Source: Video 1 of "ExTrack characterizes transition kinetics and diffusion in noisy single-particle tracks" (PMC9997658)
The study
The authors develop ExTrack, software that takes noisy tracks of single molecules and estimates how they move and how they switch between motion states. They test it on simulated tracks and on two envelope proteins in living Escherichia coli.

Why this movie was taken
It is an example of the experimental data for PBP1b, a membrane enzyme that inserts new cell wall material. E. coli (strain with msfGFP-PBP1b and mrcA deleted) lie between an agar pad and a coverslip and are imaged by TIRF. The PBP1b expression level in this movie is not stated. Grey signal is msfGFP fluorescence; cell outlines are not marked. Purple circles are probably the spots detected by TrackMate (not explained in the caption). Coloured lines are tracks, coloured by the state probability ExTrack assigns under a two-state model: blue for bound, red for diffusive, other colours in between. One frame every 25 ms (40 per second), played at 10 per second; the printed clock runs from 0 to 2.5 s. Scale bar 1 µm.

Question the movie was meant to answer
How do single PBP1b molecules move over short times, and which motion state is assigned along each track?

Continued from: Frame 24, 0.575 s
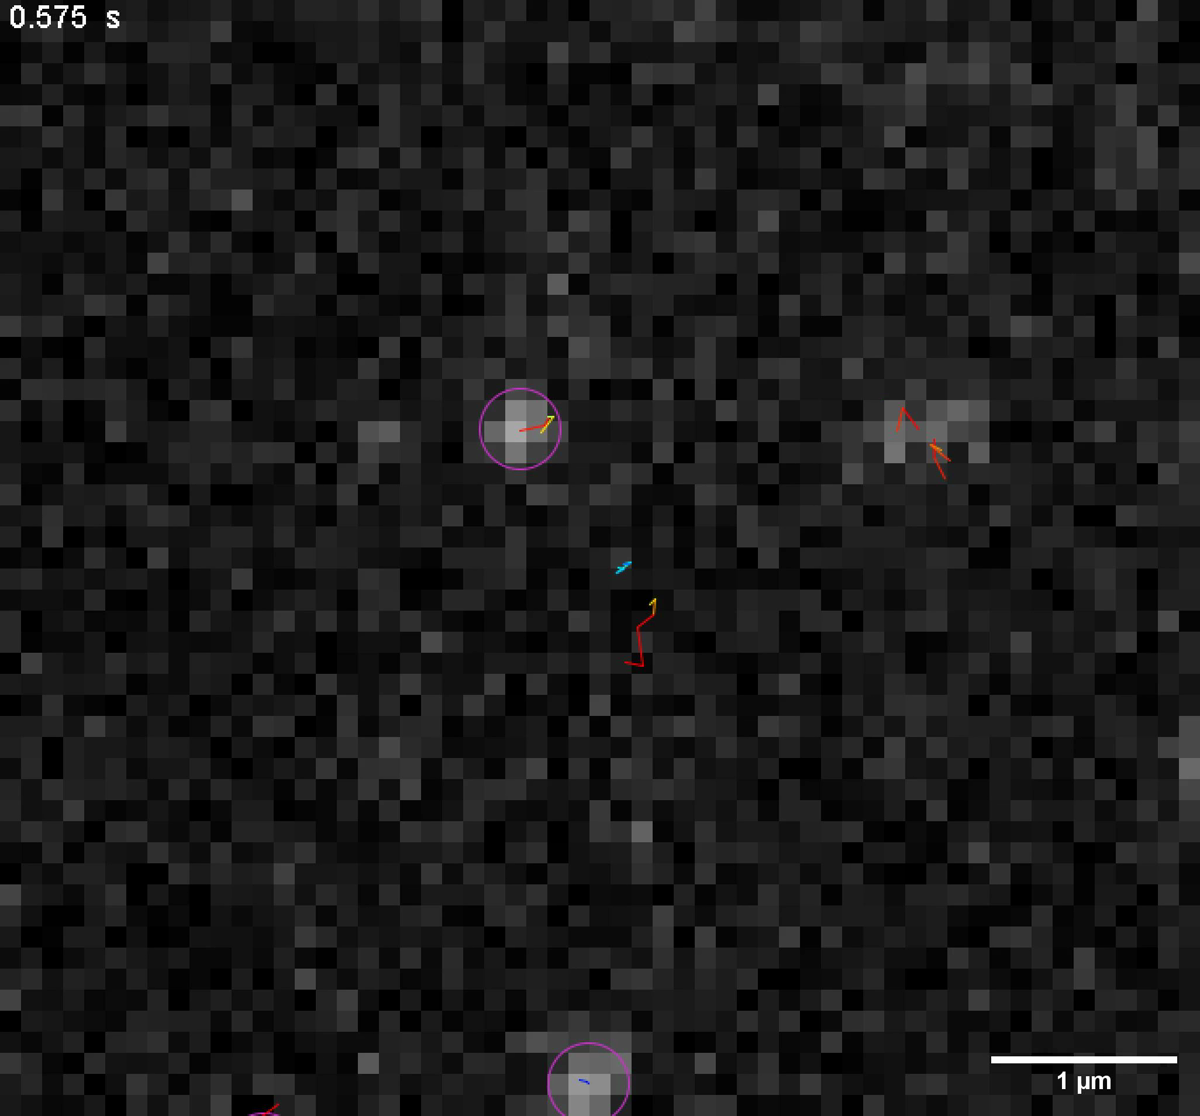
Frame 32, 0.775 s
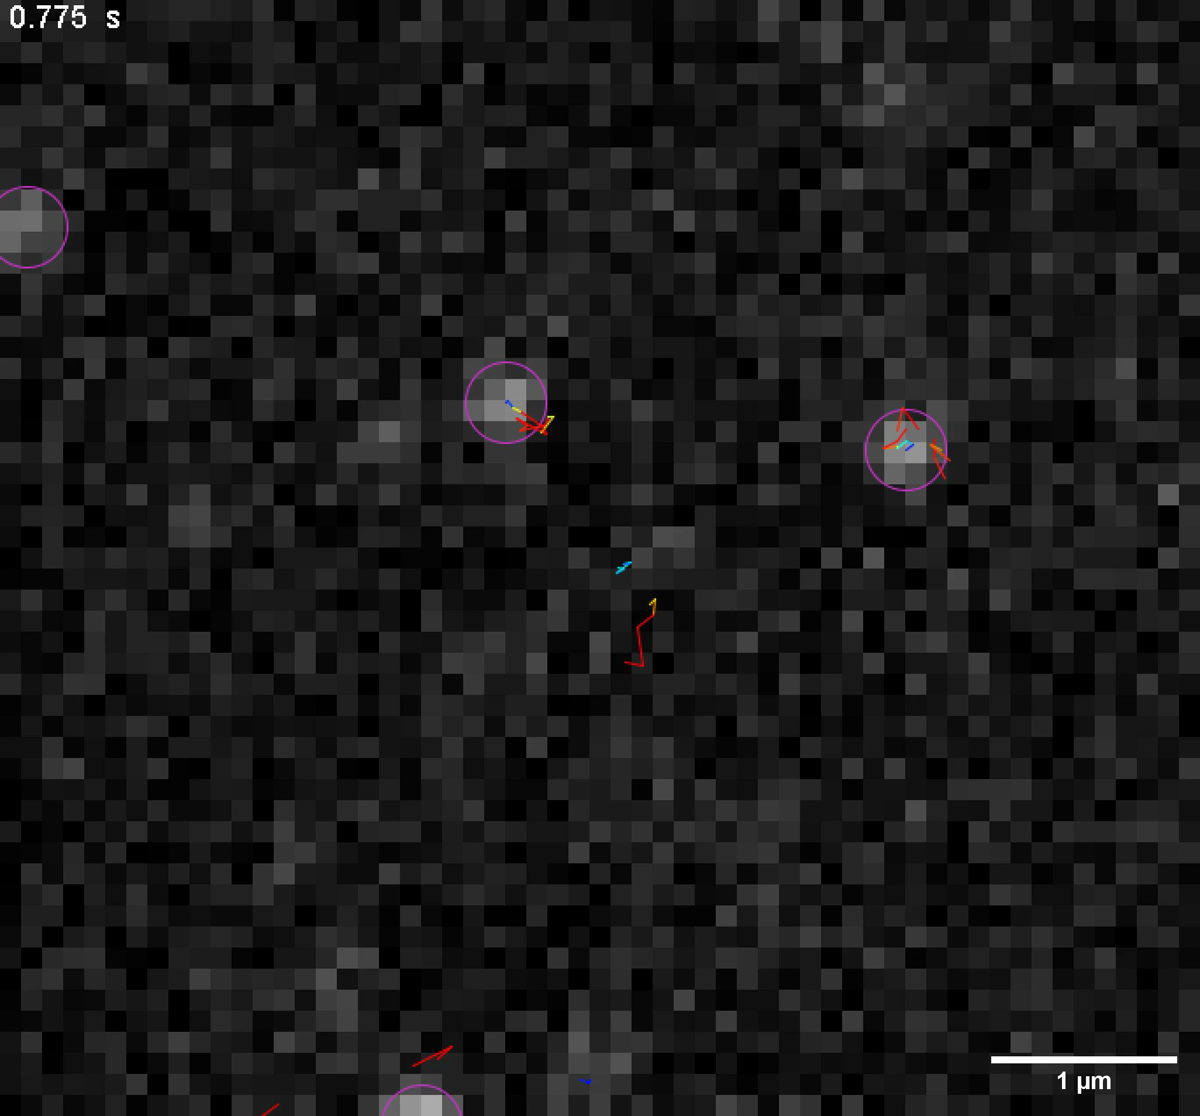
Two PBP1b molecules now appear to switch from searching to being held, each within a single track. Above the centre, the enzyme wanders back and forth, with steps of about 0.18 µm at 0.650 s and 0.14 µm at 0.700 s, then barely moves from 0.750 to 0.775 s, and ExTrack shifts it from diffusive to bound. To the right, PBP1b stays within about 0.1 µm from 0.675 s onward, and its score changes in the same direction. Capture by the wall or a partner would do this, but these slow stretches are short and synthesis is not visible. The right-hand spot was brighter at 0.600 and 0.625 s than just afterwards, perhaps because two enzymes overlapped, so which one was held is uncertain.

Near the lower edge, the held PBP1b stays put and scored bound until 0.625 s, then dims and loses its mark, but is detected again at nearly the same place at 0.700 s. This favours intermittent dimming of one anchored molecule, though replacement remains possible. A neighbour moves about 0.2 µm in 25 ms and is scored diffusive, so search continues nearby. From 0.725 s a spot is marked at the very edge of the field below that track and soon brightens; it could be the same enzyme slowing, but it is cut off and not joined.

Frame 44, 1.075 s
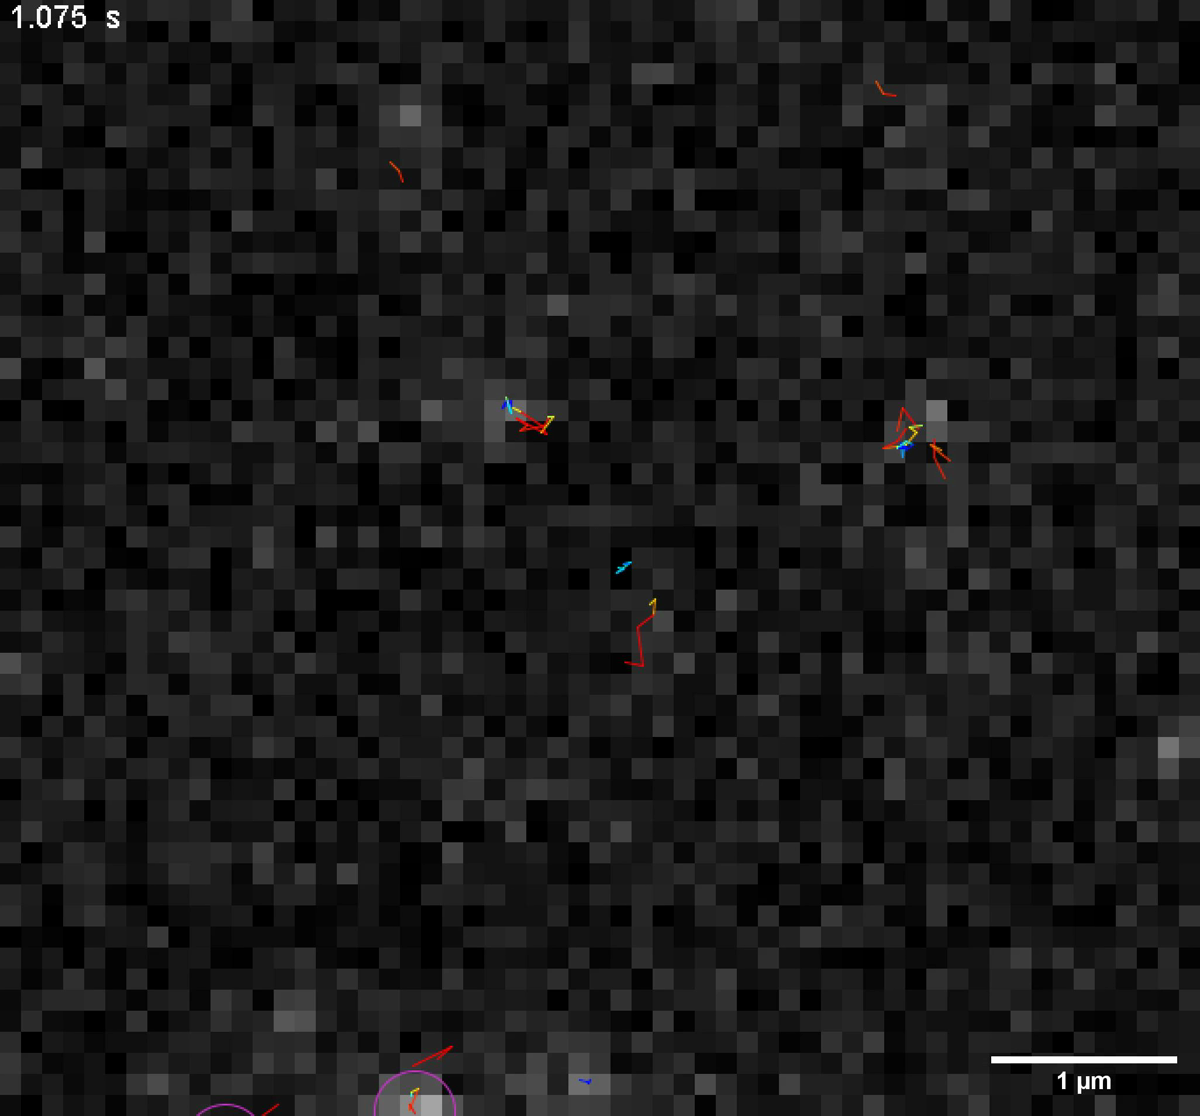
The PBP1b molecule above the centre now gives the movie's strongest case for a held enzyme. Apart from an unmarked frame at 0.950 s, it stays within about 0.05 µm of one place from 0.750 to 1.050 s, and ExTrack keeps it mostly bound. A hold of about 0.3 s makes chance slow diffusion unlikely and fits anchoring by the wall or a partner, though synthesis remains unseen. Its mark is gone by 1.075 s while faint signal remains, so dimming or bleaching is as plausible as release.

To the right, PBP1b is held nearly as long, within about 0.06 µm of one place from 0.675 to 0.950 s, then drifts about 0.1 µm by 1.025 s, and its score shifts from bound to intermediate. It may be letting go and resuming its search, but a neighbouring enzyme could also displace the apparent position.

Near the lower edge, PBP1b reappears at 0.925 s within about 0.1 µm of its earlier held site, and weak signal stays there in most frames between, further supporting one intermittently dim, anchored molecule. The bright spot cut by the field edge lingers until about 1.075 s, but its score goes from intermediate to diffusive, so a lingering spot is not necessarily a bound one. Two molecules higher in the field give only brief, diffusive tracks, so searching enzymes remain harder to follow.

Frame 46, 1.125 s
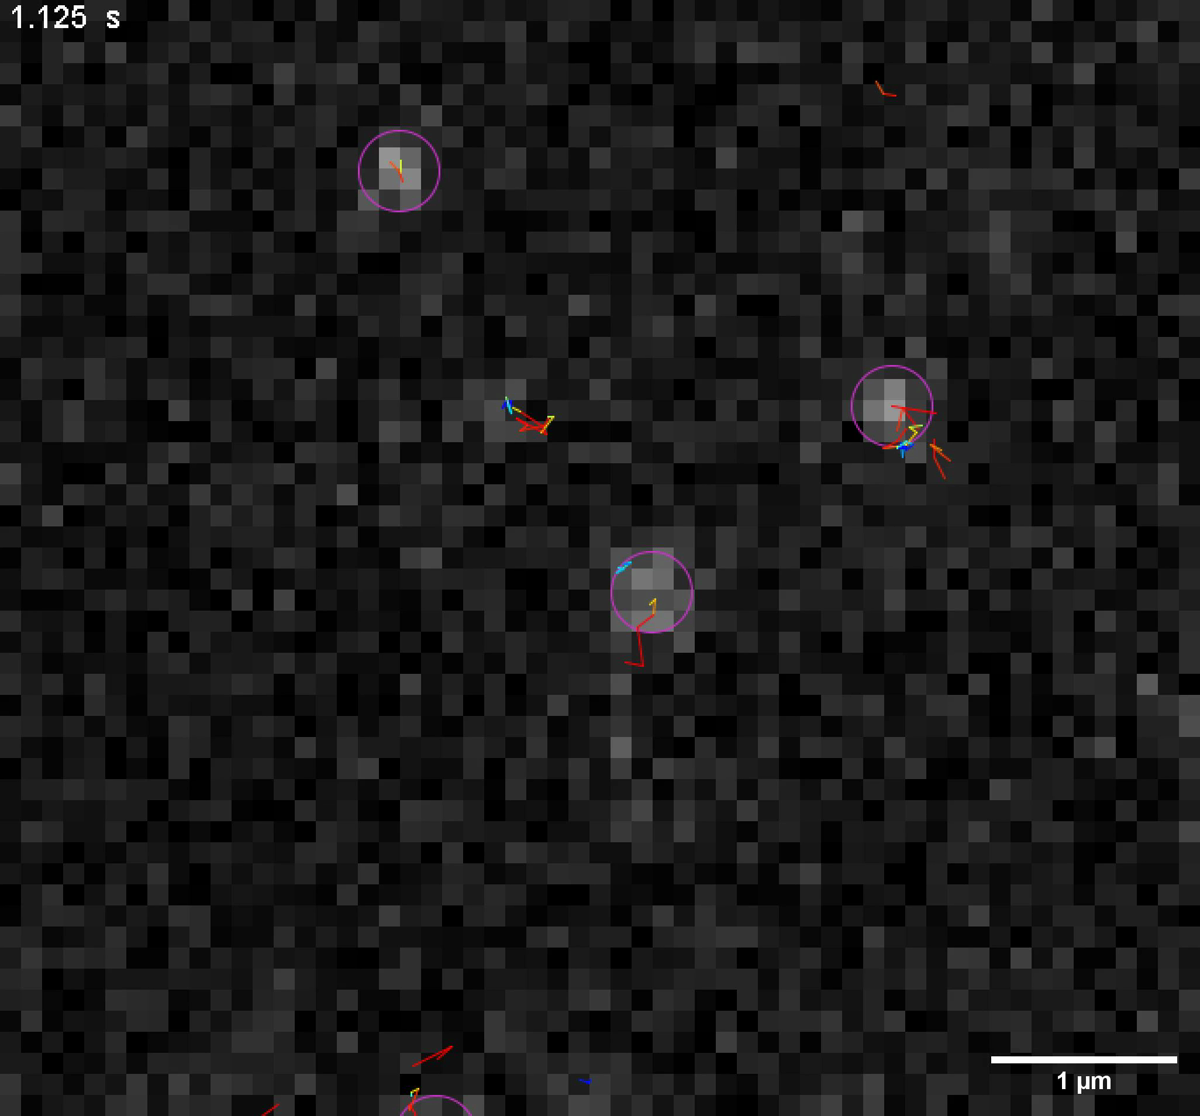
A PBP1b molecule to the right is now searching the membrane. Between 1.100 and 1.125 s it crosses about 0.24 µm in one 25 ms step, scored diffusive, passing about 0.2 µm from the site where an enzyme had been held. This fits the earlier suggestion of release and renewed search, but the new track is not joined to the old one, so a neighbouring enzyme could be the one moving.

Higher in the field, PBP1b is detected again on its earlier short diffusive track and shifts only about 0.05 µm while its spot sharpens. ExTrack scores this step as intermediate. It may be slowing, but one step cannot show capture.

Near the centre, PBP1b appears at 1.125 s as a broad spot, close to where the diffusive molecule was lost at 0.425 s. Fluorophore recovery or a new arrival are both possible; after 0.7 s, position does not establish identity.

The held molecule above the centre remains unmarked, so its fate is still open.

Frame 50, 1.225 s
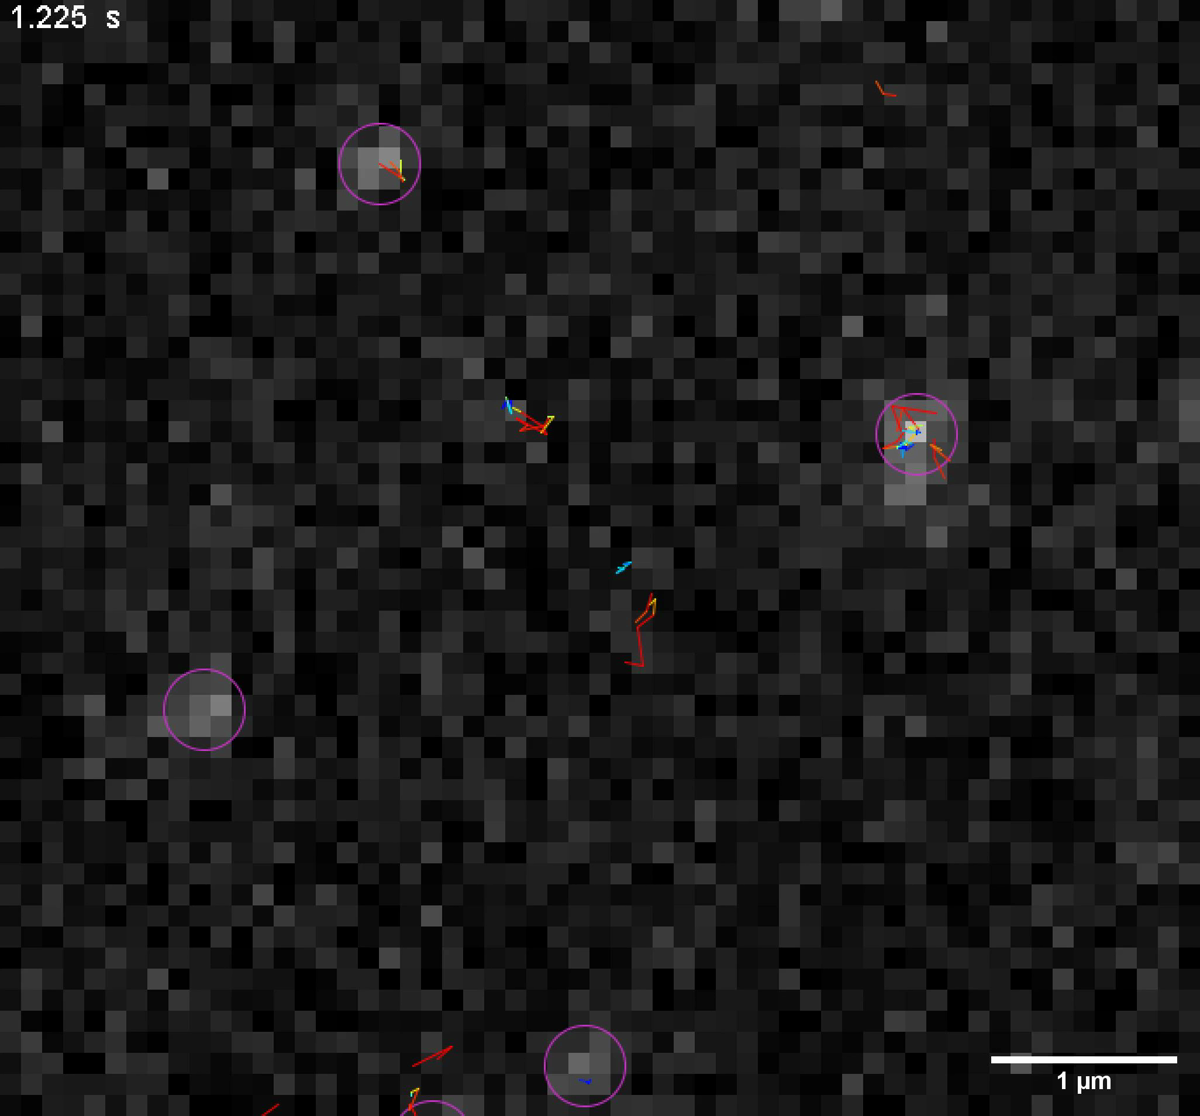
A PBP1b molecule to the right appears to pass from searching to being held. After steps of about 0.14 and 0.1 µm, it stays within roughly 0.02 µm from 1.175 to 1.225 s, somewhat brighter than while it was moving, and ExTrack moves it from diffusive to bound. Capture by the wall or a partner would fit, but three still positions could be chance. It stops about 0.1 µm from the earlier hold, perhaps at the same site or by recapture. Signal beside it at 1.225 s again suggests a neighbour.

Higher in the field, PBP1b stays within about 0.05 µm until 1.200 s, then shifts about 0.11 µm in a step scored diffusive, which weakens the case for capture.

Near the centre, PBP1b signal briefly separates into two patches, suggesting two molecules or motion blur; the tracked one drifts diffusively and is lost by 1.200 s.

Near the lower edge, PBP1b is marked again within 0.1 µm of its held site, consistent with an anchored, intermittently dim molecule or a replacement.

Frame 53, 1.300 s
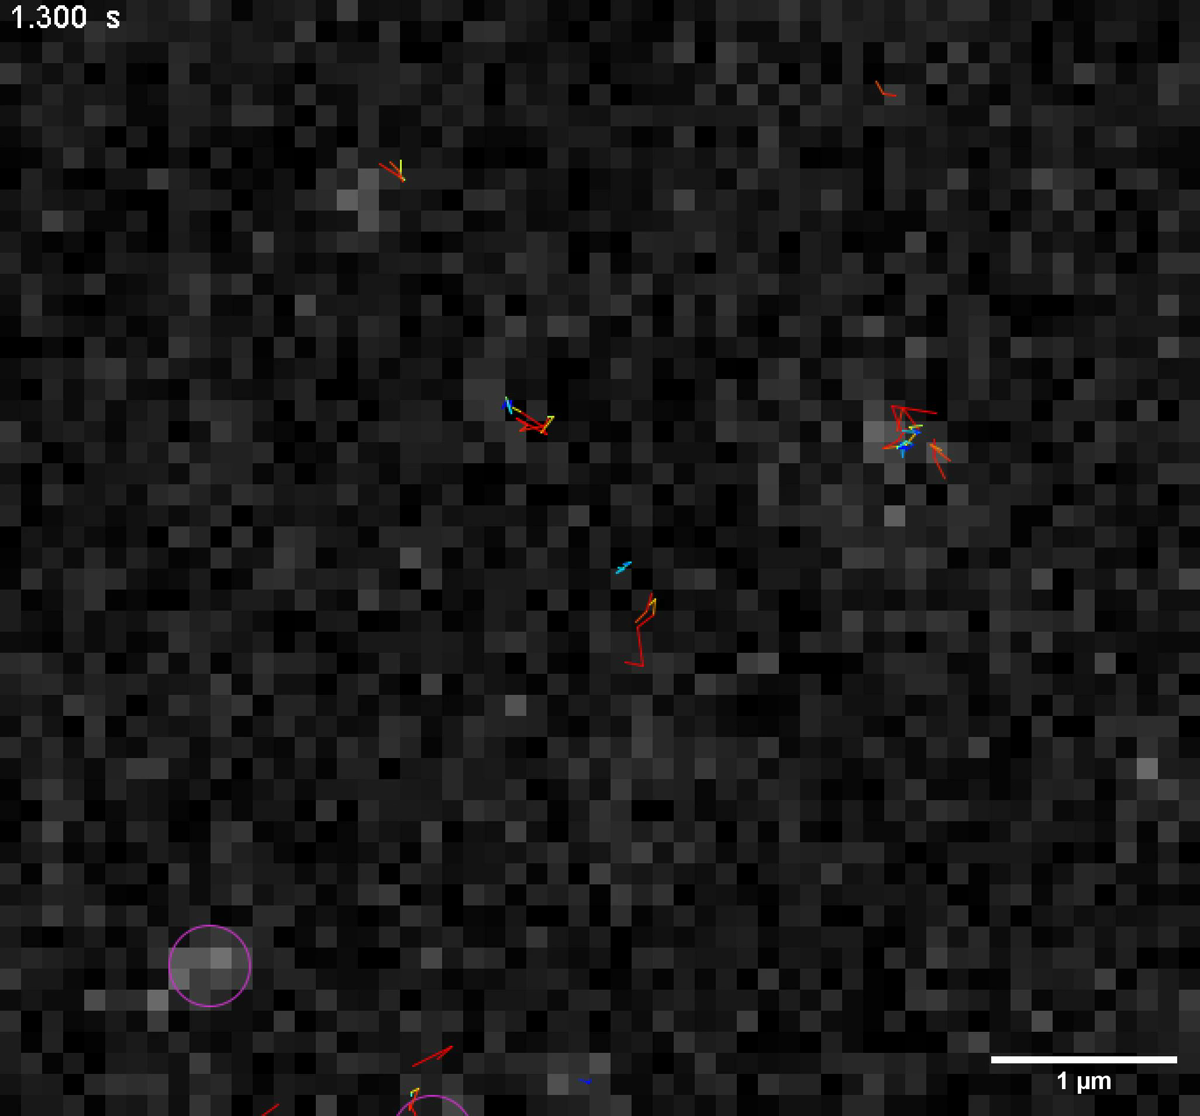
The right-hand PBP1b molecule extends its hold to about 75 ms and then loses its spot. It stays within about 0.05 µm through 1.250 s, still bright and scored bound, so a fourth still position modestly strengthens the case for capture by the wall or a partner. By 1.275 s the bright spot is gone, with dim signal about 0.2 µm to one side and diffuse signal lingering at 1.300 s. The enzyme may have been released into fast diffusion, which would blur its light, but msfGFP bleaching that leaves a neighbour visible fits equally well.

Higher in the field, faint unmarked PBP1b signal shifts about 0.2 µm from the last marked position by 1.300 s. If it is the same molecule, it is still searching, further weakening the earlier idea of capture.

At the left, PBP1b is marked at two sites about 1.4 µm apart, at 1.225 and 1.300 s. These are probably separate molecules, and neither yields a track.

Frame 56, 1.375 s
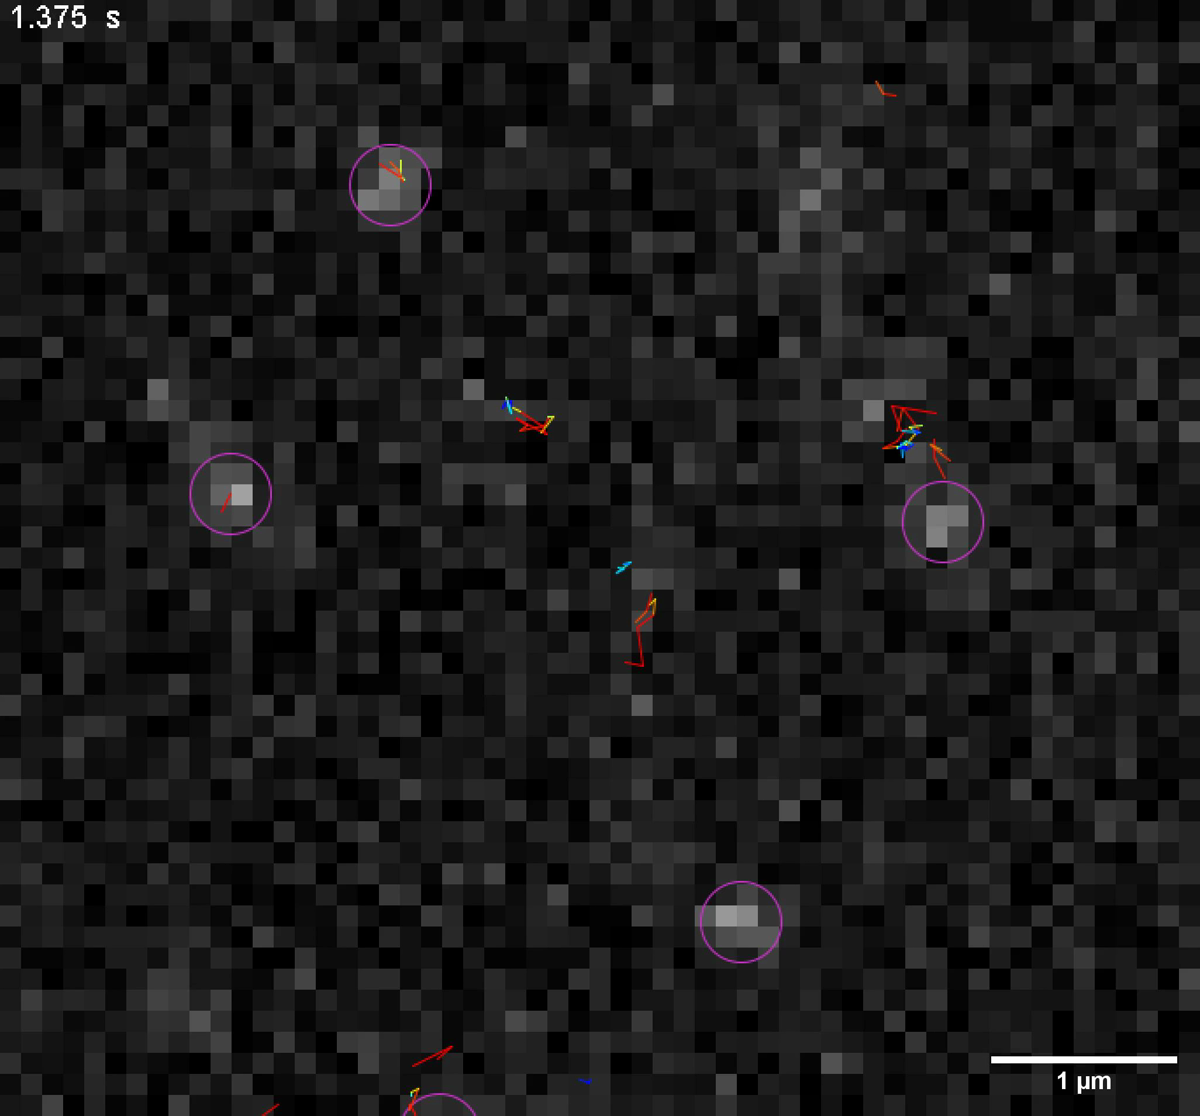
A PBP1b molecule at the right is visible again within about 0.1 µm of the earlier hold, 75 ms after the last mark there. It is brightest at 1.325 s, shifts about 0.1 µm by 1.350 s, then leaves only weak signal. This return favours temporary dimming or brief fast movement over bleaching, but a neighbouring enzyme could have replaced it. The spot marked at 1.375 s lies about 0.65 µm away and is not joined, so it is probably another PBP1b.

Higher in the field, PBP1b signal drifts back to its earlier track, then shifts only about 0.04 µm by 1.375 s. Such local wandering fits slow or confined search, though two marked positions cannot show capture.

At the left, one PBP1b takes a 0.11 µm step scored diffusive. Toward the lower left, another marked spot shifts about 0.17 µm, then dissolves into diffuse signal, consistent with fast search or dimming.

Near the lower edge, the weak signal that had persisted at the held site since the start drops to background by 1.350 s, so that enzyme has probably bleached or left.

